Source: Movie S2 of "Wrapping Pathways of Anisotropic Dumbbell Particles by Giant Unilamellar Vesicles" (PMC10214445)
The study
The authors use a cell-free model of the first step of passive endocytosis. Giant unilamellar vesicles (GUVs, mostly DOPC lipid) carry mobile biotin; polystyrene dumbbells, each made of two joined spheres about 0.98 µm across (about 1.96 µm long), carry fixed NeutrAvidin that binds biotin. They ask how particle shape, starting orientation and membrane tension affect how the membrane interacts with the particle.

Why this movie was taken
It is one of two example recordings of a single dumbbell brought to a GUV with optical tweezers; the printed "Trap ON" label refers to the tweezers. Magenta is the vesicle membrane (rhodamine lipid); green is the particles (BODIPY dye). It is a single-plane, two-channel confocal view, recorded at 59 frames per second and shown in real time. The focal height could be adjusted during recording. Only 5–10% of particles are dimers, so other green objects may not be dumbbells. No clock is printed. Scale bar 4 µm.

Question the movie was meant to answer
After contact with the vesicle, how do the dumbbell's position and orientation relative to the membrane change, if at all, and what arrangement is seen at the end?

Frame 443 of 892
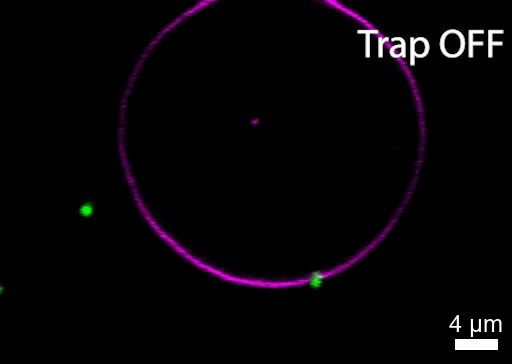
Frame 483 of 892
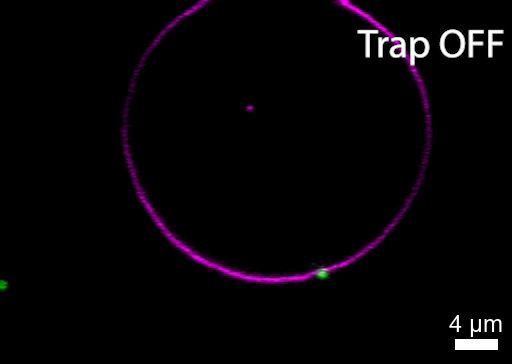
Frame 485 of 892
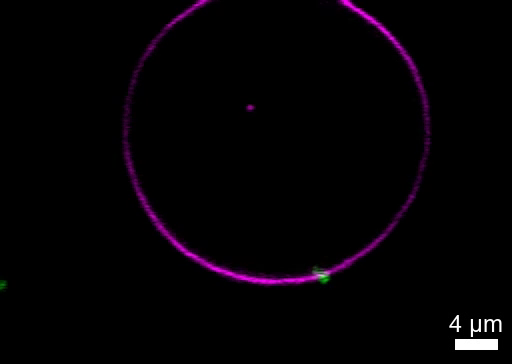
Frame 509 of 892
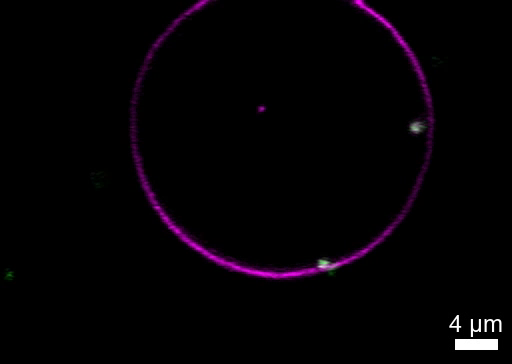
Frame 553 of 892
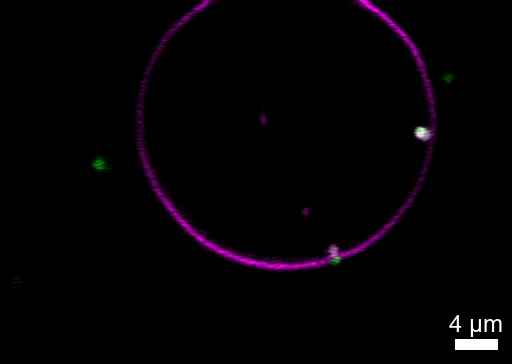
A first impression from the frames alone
Half-wrapped and apparently fully wrapped dumbbells coexist on one vesicle. Frames: in 574, 765, 771, 805 and 813 a second particle just inside the wall resolves into two lobes, both carrying rhodamine, while the manipulated dumbbell keeps one bare lobe. Free particles outside carry no rhodamine, which argues against dye bleed-through. Established knowledge: tension equilibrates quickly in a connected fluid bilayer. Inference: present tension alone cannot set the outcome; docking orientation, ligand coverage, waiting time or earlier tension could. The side-wall particle's history and any neck are not recorded.

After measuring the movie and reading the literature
One vesicle holds half-wrapped and fully wrapped dumbbells
On one artificial cell membrane, one two-ball particle appears completely wrapped while another is held only to its waist, which fits the paper's own account that docking angle and membrane tension decide the outcome, although why these two differ was not tested.

What is not tested comes first: vesicle tension, how and when the second dumbbell docked, its ligand coverage, and whether its coat is continuous with the vesicle. No cause is therefore shown, and the count is one vesicle with one dumbbell in each state.

The observation holds. While the tweezed dumbbell sits at the lower wall, a second particle lies just inside the right wall. It resolves into two lobes about 0.93 µm apart in 34 fitted frames, never more than 1.06 µm apart in 17 unselected pairs. Both lobes are inside the contour (-1.25 and -0.48 µm) and carry rhodamine at 0.8-0.9 of green; none of 110 peaks falls below 0.5, whereas free particles show 0.07. The coat is present at every depth of the object, and the lobes outshine the nearby wall. The tweezed dumbbell differs: its inner lobe is coated, its outer lobe lies 0.23 µm outside, and the cap beyond the wall has a ratio of 0.19. That is above free particles but falls to 0.16 by the end, so it is moving away from, not towards, full wrapping. Movie S1 gives a reference: both lobes coated and about 1 µm inside. One measurement sits badly: the side dumbbell's tilt, 29° in projection, is below the 65-90° of the paper's plotted fully wrapped examples, though the paper says this angle varies and its graphic shows a steep case. Frame 443 is too early a start.

The interpretation is partly supported. If tension is shared (established knowledge), present tension does not by itself fix each particle's state. But wrapping is essentially irreversible and consumes membrane, so a particle wrapped earlier on a floppier vesicle stays wrapped; the 2016 sphere paper says exactly this. Docking angle, coverage, earlier tension and waiting time cannot be separated here. The tweezed dumbbell was followed for only about 6 s after half-wrapping, although the paper reports fewer than 10% converting within about 10 min.

The source paper already explains the behaviour: two end states, set by tension and initial angle, with second-lobe contact decisive and coating inhomogeneity and rising tension named. Its figures, including SI Fig. S2 and S6, show one dumbbell at a time. In rods, one particle was engulfed while its neighbour stayed side-wrapped on the same vesicle.

Verdict: a real but unremarked single example of known behaviour. It suggests scoring many dumbbells per vesicle with docking order recorded; it is not evidence against tension control.

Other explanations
1. Two separately wrapped beads in contact: separation never above 1.06 µm in 17 unselected pairs; inner lobe too deep for a bead with its own short neck (inference). Wrapped spheres do attract (PMC5020653), and only 17 of 98 frames resolve two peaks. 5%.
2. Bleed-through or wall blur: free particles 0.07 against 0.8-0.9; wall dimmer than the lobes. <2%.
3. Debris-coated dumbbell in the lumen: lipid debris is known in this system and magenta debris is visible in this vesicle's lumen, but both lobes are evenly coated. 4%.
4. Coat pinched off, or neck still open (E1): no neck is resolved; not separable.
5. The manipulated dumbbell is only at an earlier time: Movie S1 passes through this stage, and only about 6 s follow the half-wrapped pose. Against: <10% convert in about 10 min, and its outer cap becomes less magenta. About 10%.
6. Ligand coverage: an order-of-magnitude spread is cited; a plausible contributor, untested.

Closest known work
Nearest: PMC10214445 (source, opened): both states and the same named causes; not both on one vesicle. PMC5020653 (opened, passages): spheres, all-or-nothing wrapping, fraction set by coating on floppy vesicles, wrapping raises tension; no half-wrapped dumbbell. PMC11025115 (opened, part): orientation-dependent rod wrapping, and one rod engulfed while its neighbour stayed side-wrapped for minutes on the same low-tension vesicle; depletion adhesion, rod cluster. PMC10372639 (opened, passages): theory of coexisting shallow and deep wrapped states for microgels. PMC9101053 (not opened, abstract opening only): Janus particles. Left as new: only that a one-lobe and a two-lobe wrapped dumbbell share one vesicle.

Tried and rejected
Rejected: bleed-through, wall blur, projection from above or below the wall, repeated or spliced frames; two beads made unlikely. A first free-particle ratio of 1.00 came from printed white text and was redone masked. Contour modes 2 and 3 (1.2-1.3% and 0.6-0.7% of R, early and late) include scan noise and give no usable tension; Movie S1 is rougher (2.0 and 1.5%) but is a smaller vesicle. Depth uses a global circle fit; the paper uses a local one. Ratios depend on display scaling, so Movie S1 is only a qualitative reference.

